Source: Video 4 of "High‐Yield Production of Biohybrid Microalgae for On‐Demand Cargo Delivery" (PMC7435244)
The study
The authors coat the single-celled, biflagellated green alga Chlamydomonas reinhardtii (CC-125, wild type mt+, about 10 µm across) with the biopolymer chitosan and nanoparticles. They test how the coating attaches and what it does to swimming and light response, with drug delivery as the intended use.

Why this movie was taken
It belongs to the swimming tests of coated cells. Live algae were incubated for 5 min with chitosan solution containing chitosan-coated iron oxide nanoparticles (CSIONPs, about 200 nm, red fluorescent), spun down and resuspended in TAP medium. Single panel; red is labelled CSIONPs. The algae also have natural autofluorescence, and the paper does not say how much it adds to this channel. Chitosan is not displayed. The frames are labelled "Real time", but no clock or frame interval is given. Scale bar 100 µm.

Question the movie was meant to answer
How do algae treated with the nanoparticle coating behave in medium, and where is the red nanoparticle signal in relation to the cells over time?

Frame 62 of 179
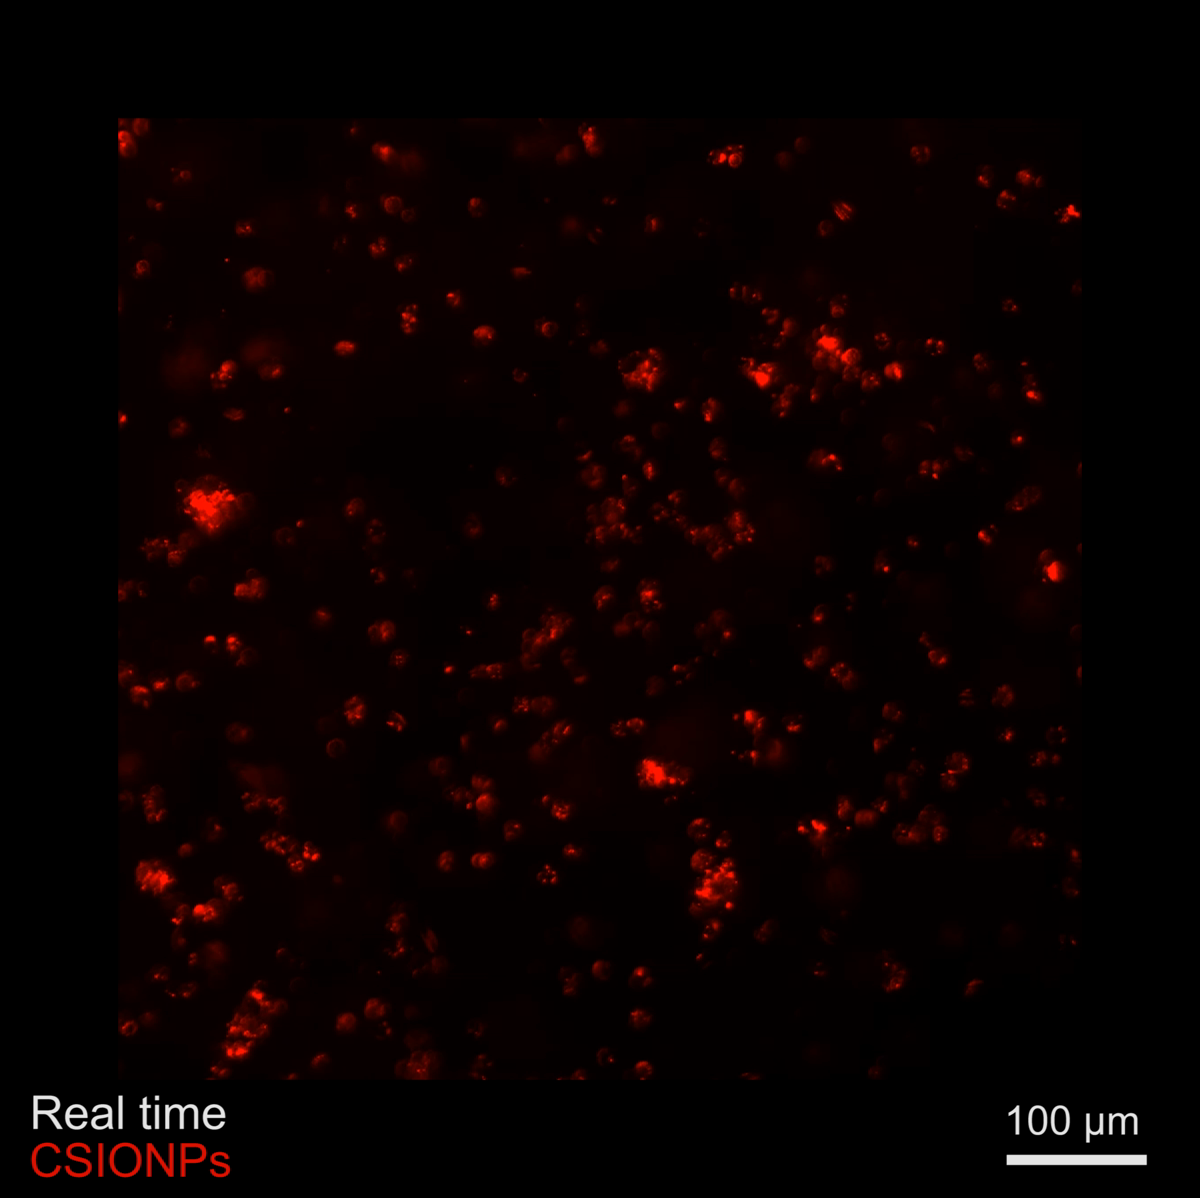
Chlamydomonas reinhardtii swims by beating two anterior flagella in a breaststroke, which in other work carries uncoated cells at roughly 100 µm/s while they rotate about their long axis. Its glycoprotein wall carries net negative charge, so polycationic chitosan should bind electrostatically and hold the chitosan-coated nanoparticles against the cell. The experiment asks whether cells carrying this load still swim, and whether the particles stay with them.

Here many cells appear as dim bodies, about the size of an alga, studded with several bright spots, so the CSIONP signal is patchy rather than an even shell. At about 200 nm, single particles would be hard to resolve, so the larger spots are probably particle clumps on the wall, although a flat image cannot exclude particles inside. The smoother glow filling some cells may be chlorophyll from the cup-shaped chloroplast, out-of-focus particle light, or both. Few spots lie free between cells, consistent with most particles being cell-associated after the spin.

Many cells are single or paired, but others form clusters tens of micrometres across, some very bright. Chitosan is a known algal flocculant and probably bridges neighbouring walls, though pelleting could contribute. Flagella are not visible, and one frame cannot show which cells are swimming.

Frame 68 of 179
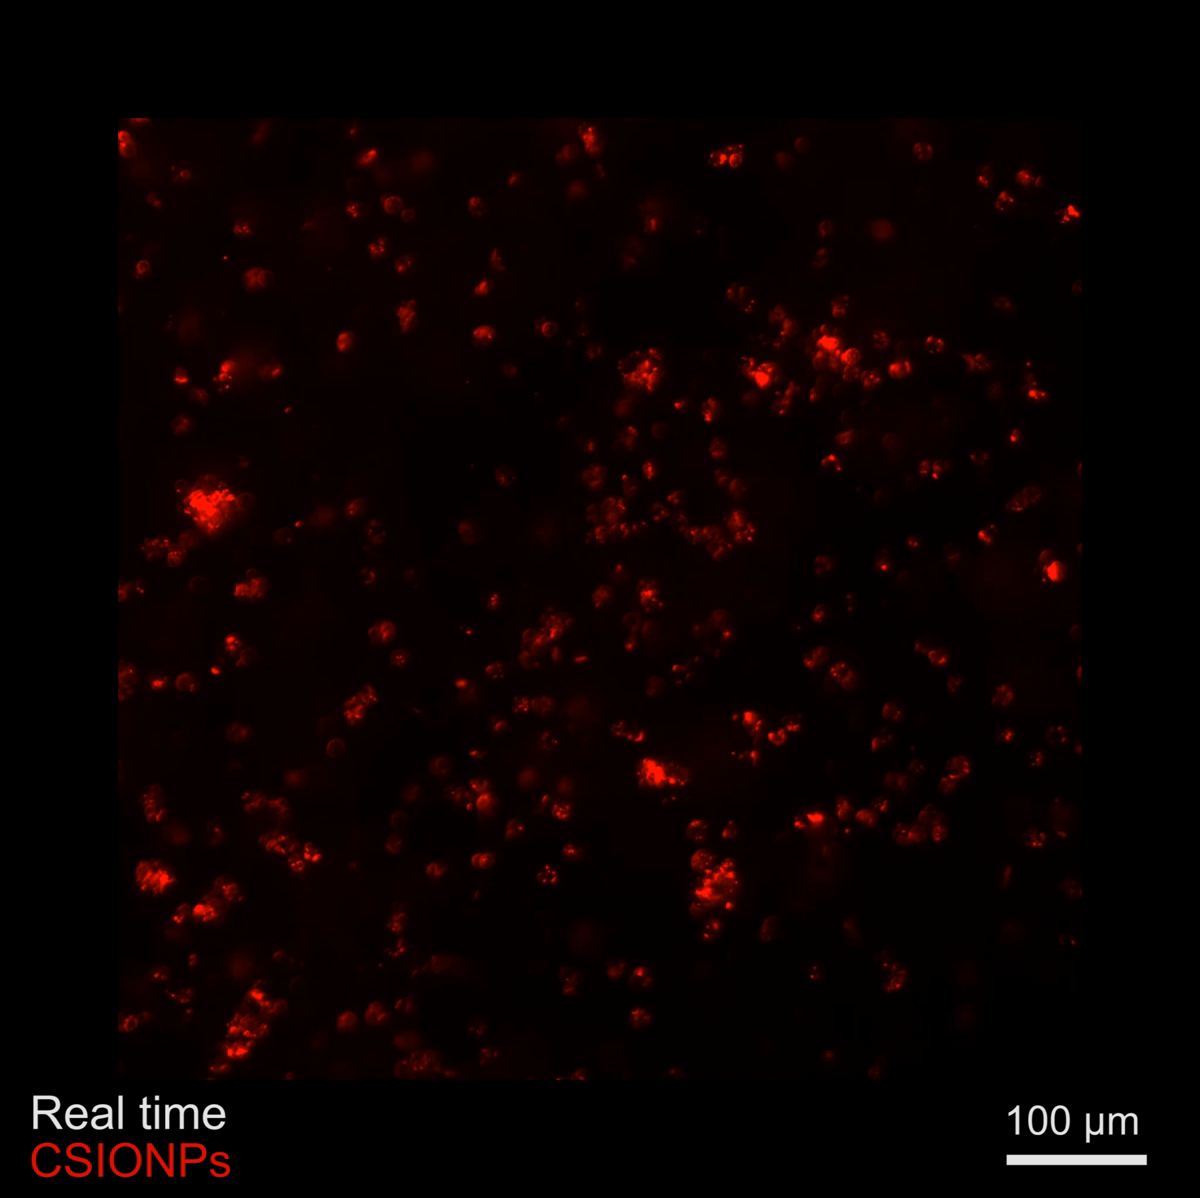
Some of the treated algae are swimming while others stay put, so the coating has not abolished motility. The large clusters and many single cells hold position and serve as a reference against bulk flow, while scattered cells between them move independently. One spotted cell travels roughly 20 µm until it abuts or overlaps a neighbour, and another moves from one side of its neighbour to another. Passive diffusion of a 10 µm cell would be far too slow for this in real time, so flagellar beating is the likely motor. Other cells leave or enter the focal plane, consistent with swimming in depth.

On the approaching cell, the bright spots move with the body and none is visibly left behind, supporting firm attachment, although chlorophyll may add to its signal. Clustered cells probably remain stationary because chitosan bridges and opposing flagellar thrusts restrain them; adhesion to the glass or loss of flagella could also immobilise cells. Without a frame interval, speeds cannot be compared with uncoated algae.

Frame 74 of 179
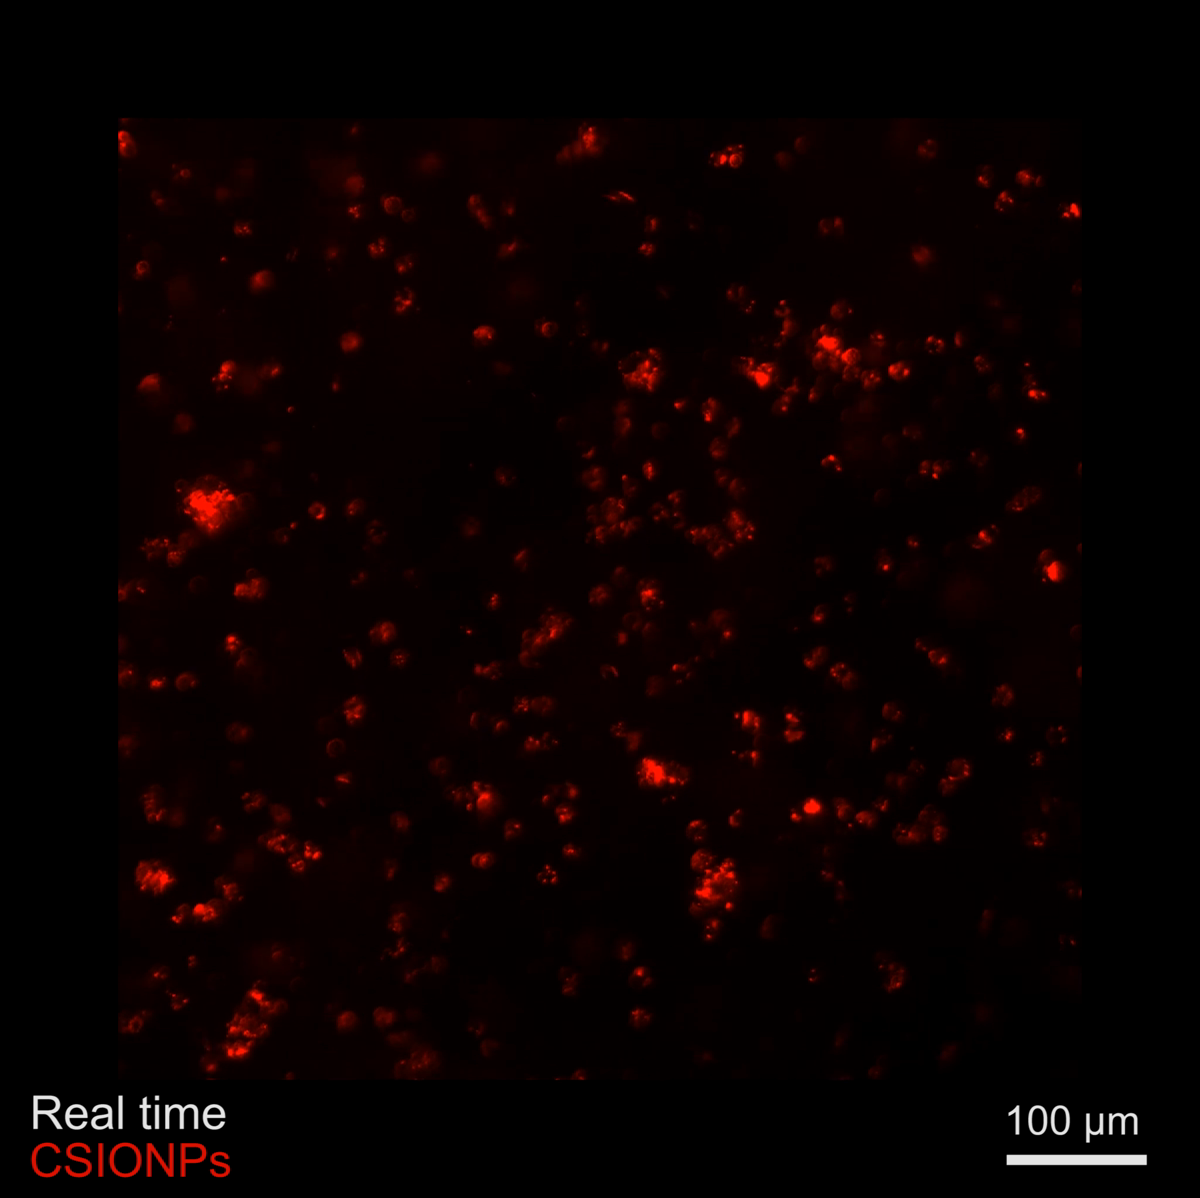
Treated cells can still swim free of close neighbours. A spotted cell that began against or over a stationary partner separates from it and moves about 30 µm away. So closeness in this flat view is not always adhesion, and chitosan bridges, if present here, were weak enough for flagellar thrust to break. The cell's bright spots go with it, smeared into paired streaks as it moves during exposure, and no detached signal trails behind.

Elsewhere, a single cell advances about 20 µm fairly steadily while its signal changes from a bar to an arc. Rotation bringing a one-sided particle patch or the chloroplast into view could explain this, though motion blur contributes. One doublet turns by tens of degrees while remaining paired, as expected if unbalanced thrust from one or both joined cells produces torque.

The large clusters still hold position, probably because their many attachments and contact with the glass outweigh any remaining thrust.

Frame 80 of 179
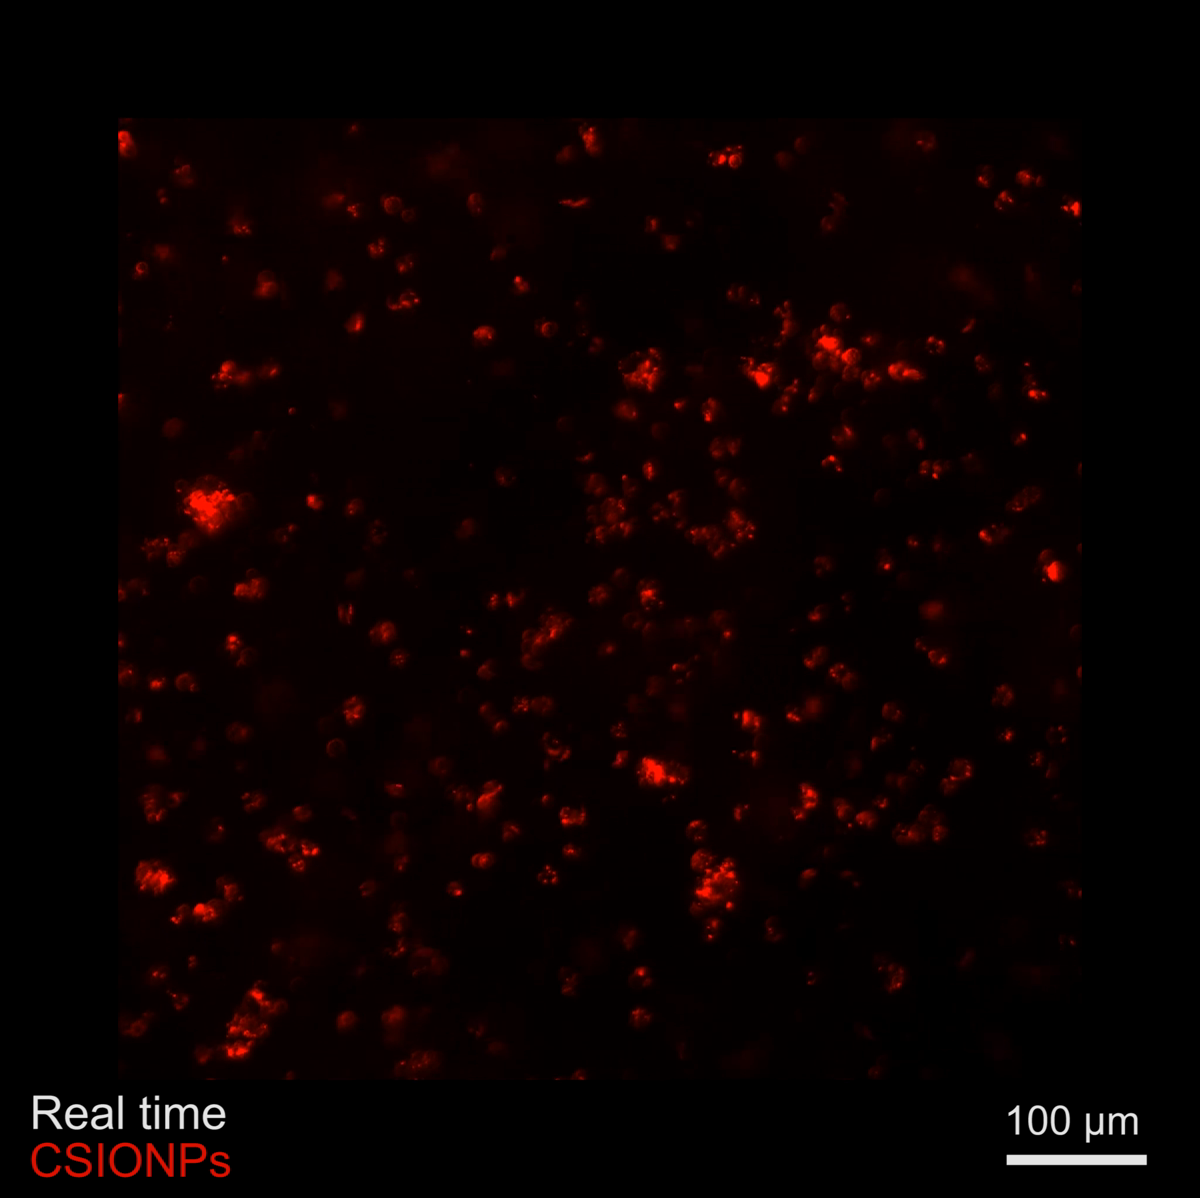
Individual treated algae keep swimming steadily, while small aggregates are turned more than they are transported. The spotted cell with paired streaks travels about 30 µm further along a nearly straight path, and two others cover roughly 35 µm in different directions. Diverging paths beside fixed clusters argue against bulk flow and favour each cell's own flagellar beating. Their streaks lie roughly along the direction of travel, supporting exposure smear, and no shed signal is visible behind them. Another cell swims about 30 µm until it lies beside a spotted neighbour; contact cannot be established in this flat view.

One small group changes from a row of spots to an open arc while shifting only about 10 µm, and a nearby group also reorients. Joined cells probably point their flagella in different directions, so their thrusts partly cancel yet leave a net torque. The largest clusters still hold position. Aggregated cells therefore travel less than the free swimmers here, but without uncoated cells in view the effect of the coating itself cannot be weighed against that of clumping.

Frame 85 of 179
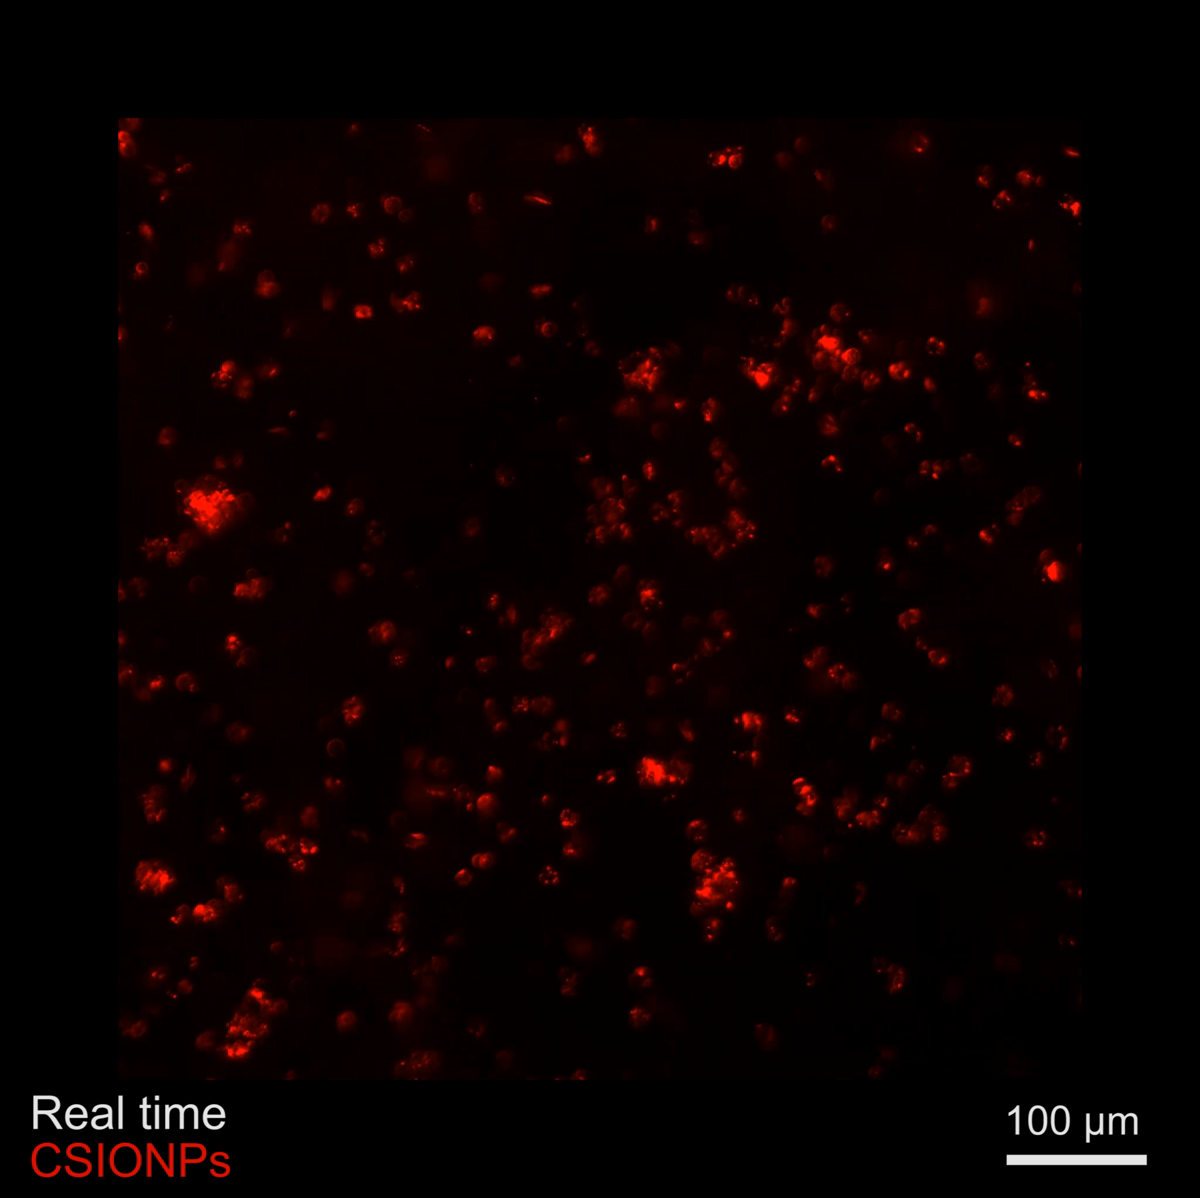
Motile algae keep carrying their spotted signal along separate paths while the large aggregates stay fixed. One cell swims about 30 µm toward a pair of neighbours, its bright spots drawn into a row along its route by motion during exposure. Another crosses about 25 µm of open medium in nearly the opposite direction. A spotted cell moves about 15 µm away from a large fixed cluster, with no visible trail of detached signal. A slower cell closes steadily on a stationary one, so swimming itself may create new contacts that chitosan could turn into bonds.

The small group that had opened into an arc becomes compact with less than about 10 µm of net shift, and another group reorients nearly in place, again fitting mismatched flagellar thrust. Single cells can turn in place too: one isolated, patchy body has come round to about the orientation it had at frame 62 without leaving its spot. It is probably pinned to the glass while its flagella still roll it, so turning in place is not by itself proof of joined cells.

Many other single cells also hold position, probably through glass adhesion or flagellar impairment.

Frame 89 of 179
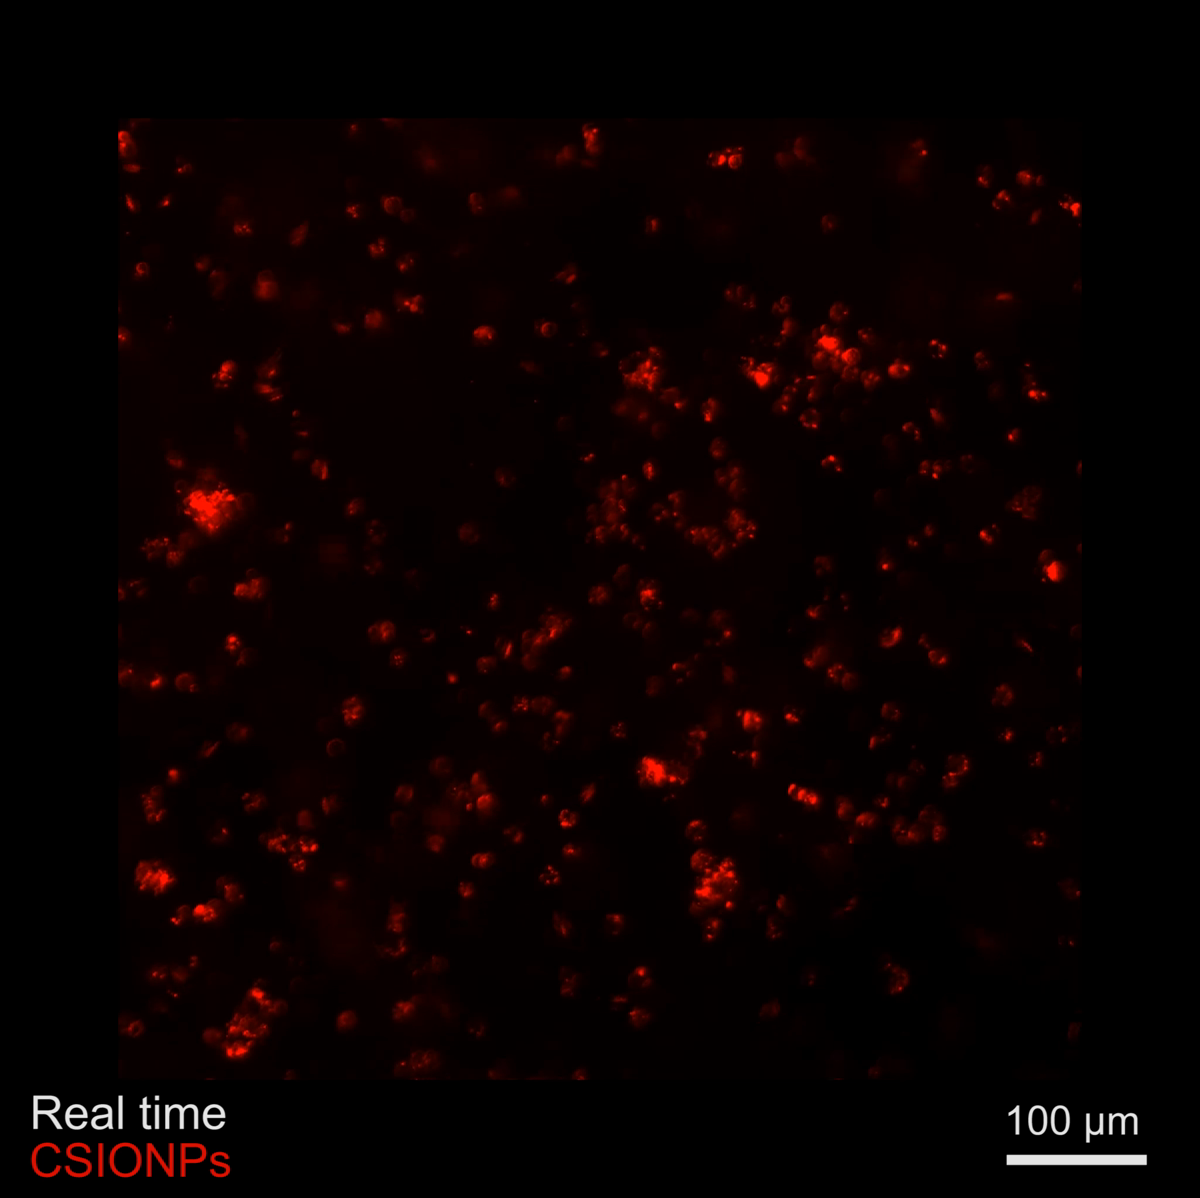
Treated algae swim in depth as well as in the plane. A cell that began as a diffuse glow in open medium sharpens into a streaked body over roughly 20 µm of travel, so some of the smooth light noted earlier is out-of-focus cells rather than free particles or chlorophyll alone.

A cell beside a bright, stationary cluster moves about 18 µm away from it, its paired spots drawing out into a streak. In this swimmer the signal travels with the body and no detached trail is visible, as expected for chitosan-held particles.

One small, bright cell swims without getting anywhere: since frame 62 it has completed a full circle about 20 µm across, passing a spotted stationary neighbour on the way. It could be held by one flagellum on the glass, be beating its two flagella unequally, or be trapped near the surface.

The small group with a row of bright bars swings by tens of degrees while its centre barely shifts. Its rotation is progressive, favouring unbalanced flagellar thrust over random jostling, though a single tethered cell turning about its attachment could look similar. The largest clusters remain fixed.

